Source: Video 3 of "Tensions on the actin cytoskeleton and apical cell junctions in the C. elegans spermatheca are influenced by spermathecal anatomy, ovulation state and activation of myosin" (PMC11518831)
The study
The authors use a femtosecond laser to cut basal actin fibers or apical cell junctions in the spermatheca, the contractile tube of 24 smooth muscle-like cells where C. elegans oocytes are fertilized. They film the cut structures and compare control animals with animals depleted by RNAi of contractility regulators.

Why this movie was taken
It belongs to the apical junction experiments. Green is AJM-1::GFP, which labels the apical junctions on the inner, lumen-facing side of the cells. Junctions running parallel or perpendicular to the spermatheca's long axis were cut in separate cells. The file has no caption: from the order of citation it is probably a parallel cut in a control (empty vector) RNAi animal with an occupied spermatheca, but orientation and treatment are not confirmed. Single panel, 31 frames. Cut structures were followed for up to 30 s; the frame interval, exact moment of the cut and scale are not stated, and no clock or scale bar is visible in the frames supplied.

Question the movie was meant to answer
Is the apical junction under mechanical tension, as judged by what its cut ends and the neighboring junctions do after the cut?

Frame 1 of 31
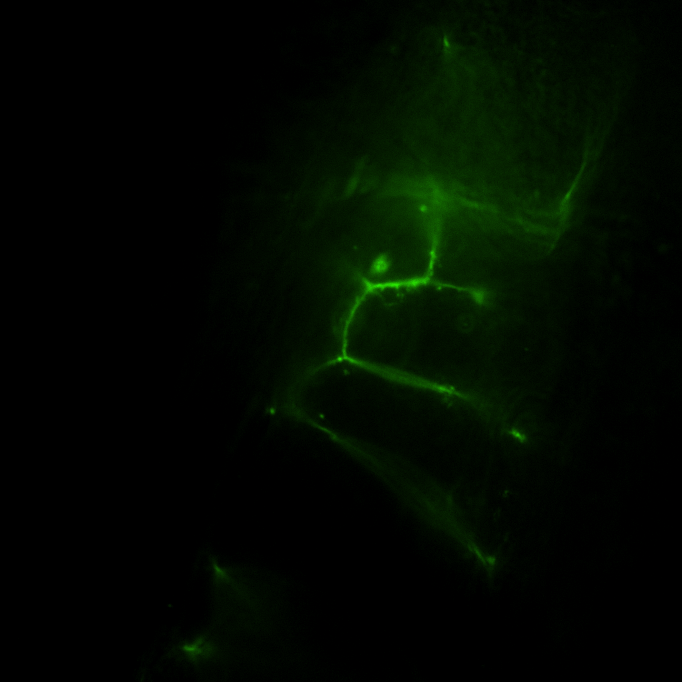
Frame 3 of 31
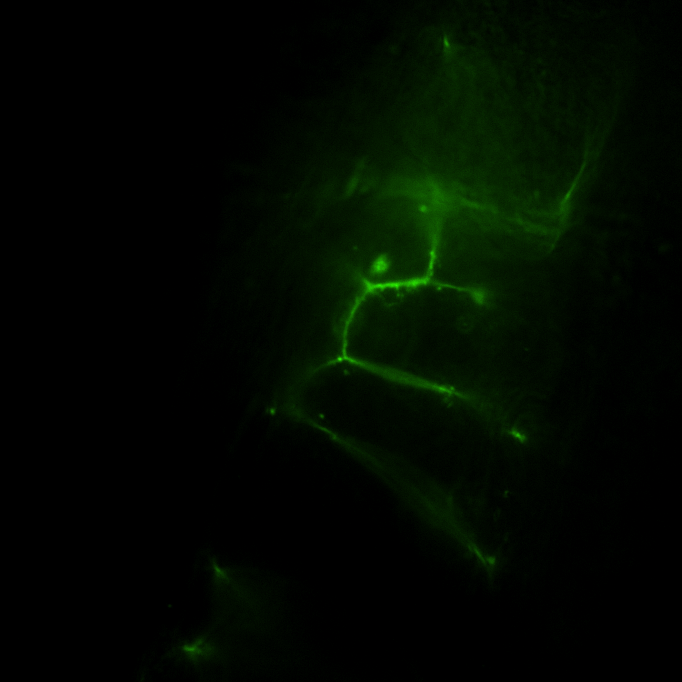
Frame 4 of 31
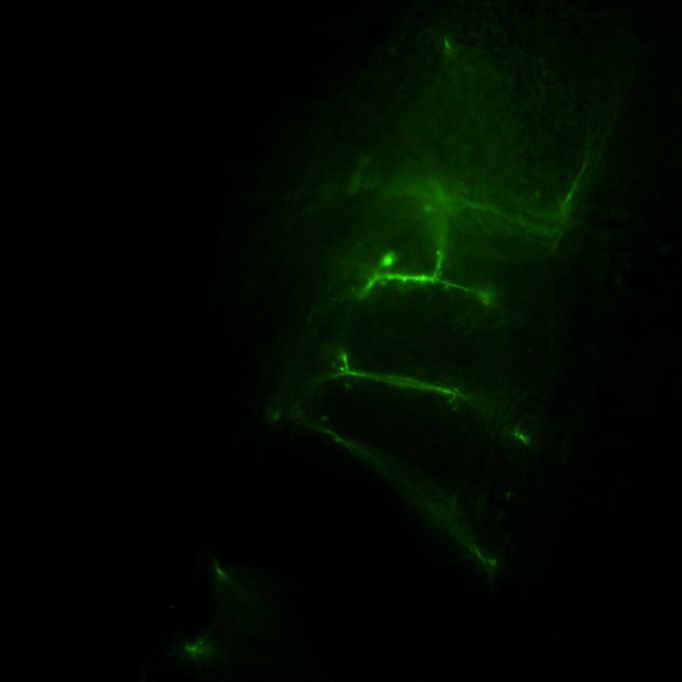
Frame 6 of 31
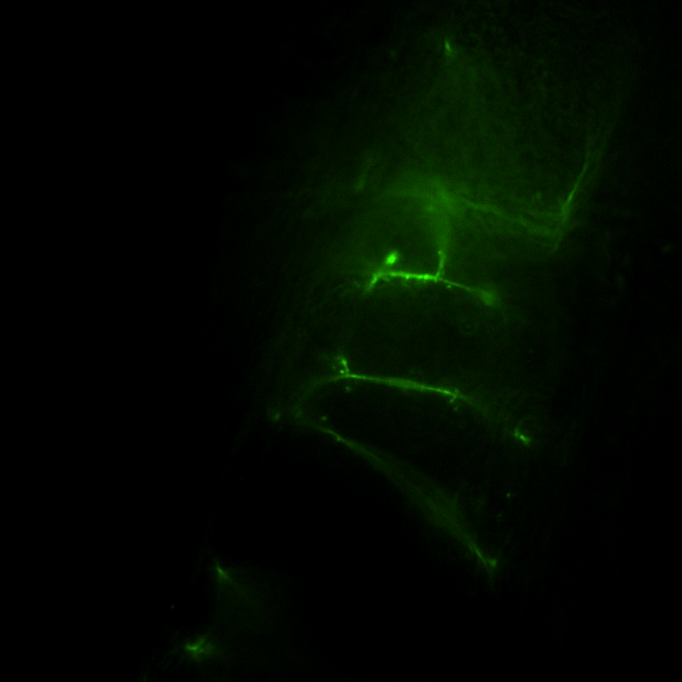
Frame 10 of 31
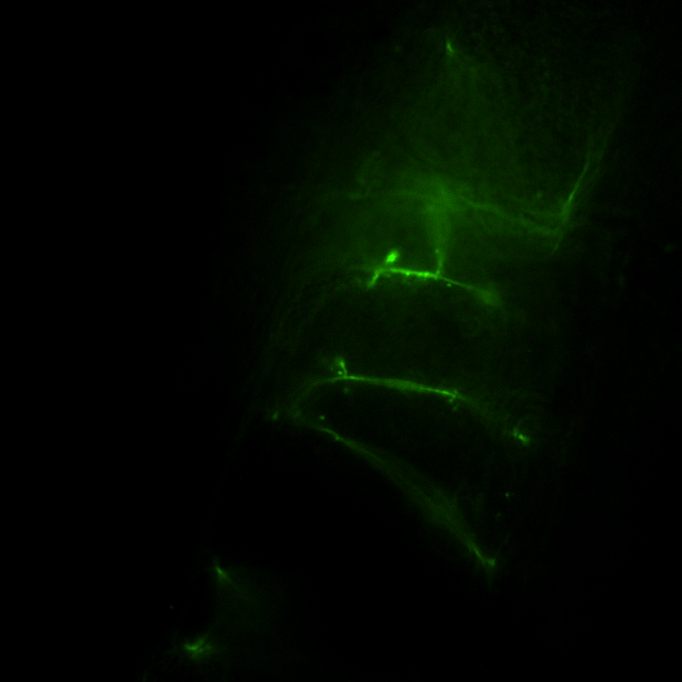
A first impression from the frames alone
Each vertex recoils along its own end of the curved border, not along one shared axis. The frames show the upper vertex jumping sideways and up, away from the slanted upper end of the bowed border. The lower vertex drops almost straight down, away from the near-vertical lower end. By eye, both paths follow the local tangent of the belt better than the straight line between the vertices. My inference is that much of the load ran as line tension within the curved belt. A sheet stretched uniformly by an egg would be expected to open more nearly along one common axis. If so, recoil direction could help separate belt tension from bulk wall stretch, which the notes leave open. The neighboring belts also steer the vertices, so one cut is only suggestive.

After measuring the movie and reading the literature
Cut junction's two ends recoil in different directions
In one filmed laser cut of a bowed cell border in the worm's sperm-storage tube, the two corners sprang back about 40 degrees away from a single straight line, but that direction cannot tell a tight border from a stretched wall, because both ideas fit equally well.

The claim that recoil direction reveals tension in the belt itself needs a test that tells belt tension from wall stretch. The test I could run was a tie, and there is only one cut to run it on.

What is seen, in 1 of 1 measurable cuts, is that the two corners of the severed bowed border spring back in different directions. The border is still through frame 3 and open in frame 4. With the motion of six distant landmarks removed, both corners move about 11 px. Written as axes, the lower goes -2 degrees (95% interval -7 to +3) and the upper 38 (32 to 47), 41 apart. The straight line between the corners lies at 17-23. Chord and best common axis each miss by about 21 degrees; the end tangents miss by 8. So the first reader's observation holds for this border. Its size is less secure: one nearby landmark used alone cuts the divergence to 18 degrees, the upper tangent is 24-49 degrees depending on the stretch fitted, and the divergence shrinks to about 24 by frame 31.

The reader's inference fails at its premise. A wall loaded in one direction opens along one axis, but a small wound in a wall stretched in all directions opens outwards, and on a bowed border those lines nearly coincide with the end tangents. This model also misses by only 8 degrees. It is not exact either: the two recoil lines cross 6.7 px left of the border (1.5 to 12.5), and three of five junction features farther away are 22-25 degrees off radial. It is a geometric estimate, not a simulated sheet.

Neighbouring belts cannot serve as a separate check. At a balanced corner, the pull of the two remaining borders points along the tangent of the third. CellFIT states this tangent rule for curved edges. The neighbours do visibly relax: the lower belt's kink flattens and the upper belt slides nearly as a rod.

Video 4, the only other junction movie, settles nothing: its upper angle runs from -12 to 57 degrees with landmark and frame, and its lower corner cannot be tracked. Movement in depth on the curved egg is uncontrolled in both.

The paper shows this cut in Figure 5A and Supplementary Figure S4A but plots retraction lengths only. In frog epithelium, cut junctions are known to feel perpendicular forces too.

Verdict: a real divergence in one border, most likely ordinary corner mechanics; its cause is undetermined. What is new is only the measured angles.

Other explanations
1. Radial opening of a stretched wall. For: misfit 8.0 deg, equal to tangents; 'belt jn' and 'right end' move 58 and 84 deg where radial predicts 63 and 80. Against: 'vert jn', 'spot' and 'lower belt end' are 22, 23 and 25 deg off; crossing point lies left of the border; no leftward motion resolved left of the cut, where signal is poor. Undecided, about as likely as 2; a mixture is likeliest.
2. Line tension in the curved belt. For: misfit 8.3 deg. Against: no better than 1; upper tangent anywhere from 24 to 49 deg. Undecided.
3. Steering by neighbouring belts. For: rod-like sliding and kink flattening. Equals 2 at force balance, so not a separate test.
4. One shared in-plane axis or the chord. Disfavoured: misfit about 21 deg (15 to 26). Remaining route: out-of-plane motion on the curved egg surface; belts change apparent width after the cut.
5. Drift or frame artefact. Rejected: frames 1-3 still; landmarks move 0.6-4 px against 11 px. Choice of landmark does change the size of the divergence.

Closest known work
Nearest, opened: PMC4055627 (CellFIT, passages): a curved edge pulls a triple junction along its limiting tangent, not its chord; the authors say their formulation is not suited to ablation recoil. Same principle; no spermatheca, no measured recoil angle.
PMC11518831 (source, opened): same cut; retraction length only.
PMC6787039 (passages): force inference with tangents and curvature compared with single and circular laser cuts in fly and quail; recoil speed and stress, not per-vertex angle.
PMC6424563 (passages): in frog epithelium cut junctions can also part perpendicular to themselves and medial-apical forces affect vertex recoil, so junction recoil is not a pure line-tension readout.
PMC10366990 (passages): PIV recoil protocol; recoil taken to follow the direction of stretch.
PMC13033030 (monolayer ablation theory): seen in search, not opened.
Left as new: only the measured angles for one curved border in the spermatheca.

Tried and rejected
Line intersection of belt and stump to place the upper vertex: unstable, the stump merges with the belt; replaced by several patches. Small patches on the upper vertex and belt midpoint gave matches at search limits. The dense displacement map gave spurious vectors along featureless belts and in dark areas, so discrete features were used. The ring granule correlated at 0.75 with an implausible vector and was dropped. Exact cut site: signal is lost over about y = 304-344 in frame 4, but the stumps had moved, so a range was tested. Joint comparison of tangent and radial models: a tie. Video 4: upper angle depends on the landmark, lower vertex untrackable. RNAi before/after panels were inspected by eye only; separate crops make angles unsafe.

